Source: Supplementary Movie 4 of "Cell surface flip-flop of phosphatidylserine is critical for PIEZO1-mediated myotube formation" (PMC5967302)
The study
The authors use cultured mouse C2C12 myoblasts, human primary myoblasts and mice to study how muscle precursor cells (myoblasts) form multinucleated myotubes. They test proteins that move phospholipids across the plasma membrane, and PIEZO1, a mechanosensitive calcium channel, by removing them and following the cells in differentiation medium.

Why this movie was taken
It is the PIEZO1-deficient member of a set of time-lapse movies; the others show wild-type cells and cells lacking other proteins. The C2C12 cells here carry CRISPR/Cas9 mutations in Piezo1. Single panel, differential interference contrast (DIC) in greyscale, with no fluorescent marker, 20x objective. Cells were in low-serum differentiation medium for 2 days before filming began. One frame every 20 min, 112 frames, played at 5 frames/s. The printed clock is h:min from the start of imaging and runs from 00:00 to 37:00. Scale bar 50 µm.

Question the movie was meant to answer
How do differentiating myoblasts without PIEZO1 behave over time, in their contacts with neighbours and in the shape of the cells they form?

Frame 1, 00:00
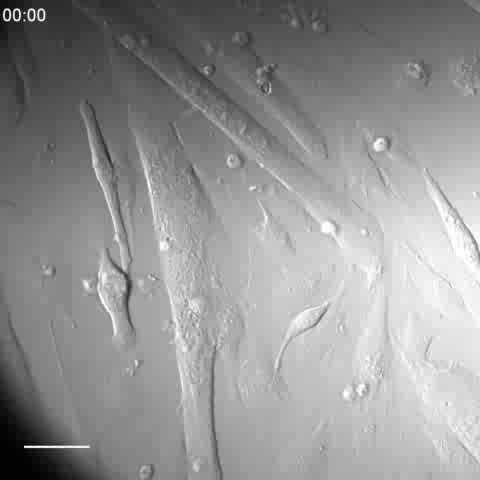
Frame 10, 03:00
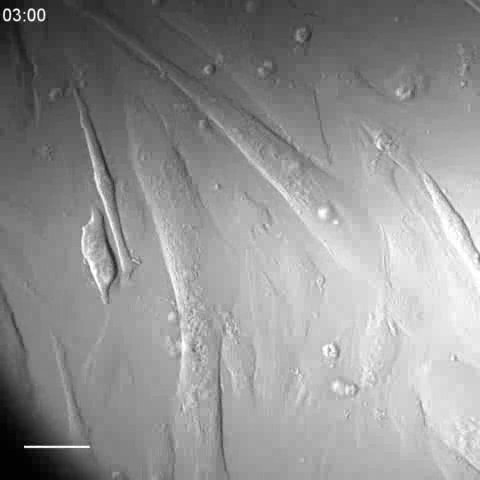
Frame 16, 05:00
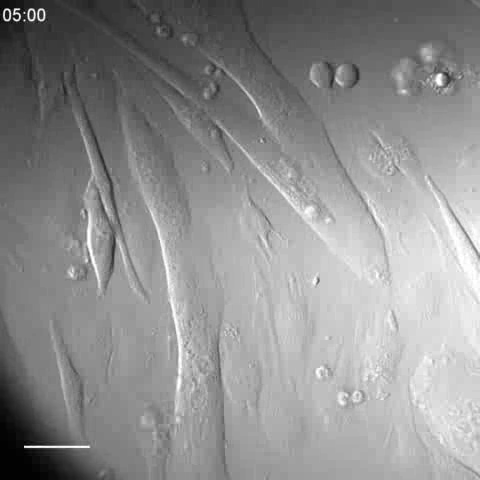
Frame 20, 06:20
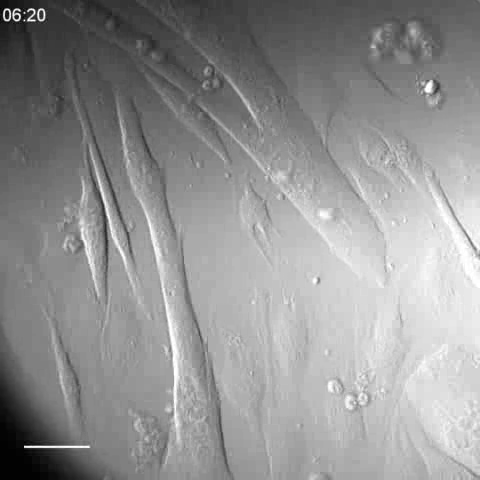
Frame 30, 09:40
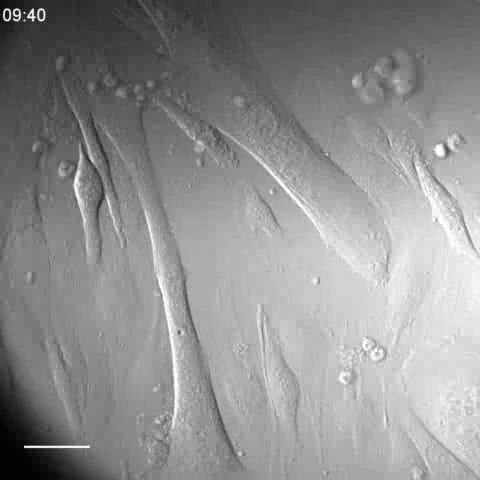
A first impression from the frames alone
The mutant cell narrows into a slender column for hours before it spreads into a sheet. Seen: this cell is broad and flat at 00:00 (about 40 µm at its middle), becomes a raised column about 20 µm wide from roughly 06:20 to 10:20, then widens to 80 µm or more by 16:20. Inference: PIEZO1 loss does not remove the ability to become slender, so the defect may lie in maintaining that form, or in keeping it after volume is added. The widening begins after the slender myoblast's outline disappears against this cell at 10:20. A simple constant lack of contractility would not predict this narrow phase.

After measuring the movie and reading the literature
Mutant muscle tube thins, then joins a sheet
One muscle syncytium lacking PIEZO1 thinned along its upper part to under 20 µm for several hours while its lower end grew wider, then broadened from the top down as it appeared to join its neighbours into one sheet.

What could not be tested comes first. The movie has no cytoplasmic or nuclear marker, so fusion, volume and contraction are inferred. The wild-type field was too crowded to trace, so nothing here shows that the behaviour is specific to PIEZO1 loss. The count is one PIEZO1-deficient syncytium and one CDC50A-deficient syncytium.

The shape change is real. Between 00:00 and 06:20 the upper part thinned from 50 to 17 µm, 39 to 18 µm and 32 to 19 µm at three heights, and this held when edge seeds were jittered; it stayed thin until about 10:40. The cell did not thin evenly: one lower level was unchanged, and below it the cell widened from 21 to 32 and 21 to 34 µm, and more near the frame edge, where the border is uncertain.

This first suggested that content simply moved down. The data support that only in part. Up to frame 10 the lower area gained 994 µm² while the upper lost 630, and granular texture moved down until frame 19. From frame 10 to 19, however, the upper part lost a further 2,111 µm² and the lower gained nothing. Retraction of a flat lamella, rounding-up of the shaft, or export out of frame are all possible. The CDC50A syncytium also argues against a general rule: it thinned at all five measured heights with no widening end in view.

Spreading began at the top. The left edge moved out at frame 31 at the upper end and frame 43 at the lowest level, about 195 µm in four hours. At frames 44-50 the gap to the diagonal syncytium was bridged. The reported 80 µm is that merged region; the limb below was 30-37 µm wide at frame 48. A slender myoblast's outline vanished at frames 31-32, just as the edge began to move, so a trigger by that event is not excluded. The CDC50A cell also broadened from its ends before its middle, but mostly from the lower end.

The paper already reports excess fusion, sheet-like syncytia and reduced cortical myosin, and in the review file the authors say these movies show myotubes fusing without control with adjacent myotubes. What it does not describe, in the parts read, is the transient slender phase or the order of spreading.

The first reader's modest point stands for this cell: loss of PIEZO1 did not prevent a slender state. That the defect lies in maintaining form after added volume is not established. This is a small time-course detail of a known phenotype.

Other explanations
A. First reader: slenderness is possible but is lost after a fusion adds volume (about 0.25). For: myoblast outline lost at f31-32 as the top left edge starts out. Against: one small cell beside a very large final area; the right edge moves only on bridging a neighbour at f44-50. One event cannot separate them.
B. Constriction or rounding-up of the shaft (about 0.3 for the f10-19 collapse). For: the loss is unmatched by visible widening; the shaft looks raised in DIC; the CDC50A cell thins at all five heights. Against: the lower cell widens and y=350 does not change. Fixed stains show reduced, not absent, cortical NMIIA and P-MLC2, so contraction is not excluded.
C. Retraction of a flat lamella on the upper right (about 0.3 for f14-20). For: the right edge moves in sharply. Against: does not explain the granule shift. B, C and export out of frame can act together and are not separated here.
D. Drift, splice or focus jump (about 0.05). Against: no jumps, continuous edges.
E. Normal behaviour of any growing C2C12 syncytium, unrelated to PIEZO1: not excluded, because WT could not be traced.

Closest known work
Nearest: PMC5967302 (opened): same cells, same sheet endpoint, same reading that neighbours fuse without control; left over is only the time course of one syncytium (transient thin phase, spreading from the joined end). PMC8834081 (opened by keyword): Piezo1 siRNA reduces fusion, contrary to the source; Yoda1 narrows myotubes; endpoint widths. PMC7408620 (opened by keyword): myosin VI loss gives thick myosac-like myotubes; endpoint. PMC8693863 (opened by keyword): time-lapse of myotube growth by recruiting myoblasts; no narrow-then-sheet course in passages read. PMC13594122 (opened by keyword): contractility and fusion in myotube patterning at tissue scale. PMC6820726 (search listing only): contractility and myoblast elongation.

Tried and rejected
Uniform whole-cell thinning in the PIEZO1 movie: rejected (y=350 unchanged, y=400-465 wider). Content transfer as the full cause of thinning, held in my first draft: withdrawn after the f10-19 mismatch and the CDC50A test. A top-down wave as a general rule: withdrawn, the CDC50A cell spreads from both ends. Width of 80 µm as one cell: rejected. Texture peak after f19: unusable. WT tracing: failed, crowded. CDC50A edges are noisy (ranges often 10-25 µm wide, e.g. y=330 f100 24 [12-39]); its scale bar measured about 61 px but 64 was used, so widths may be about 5% low. Tetraspanin hyperfusion search: nothing on transient narrowing.

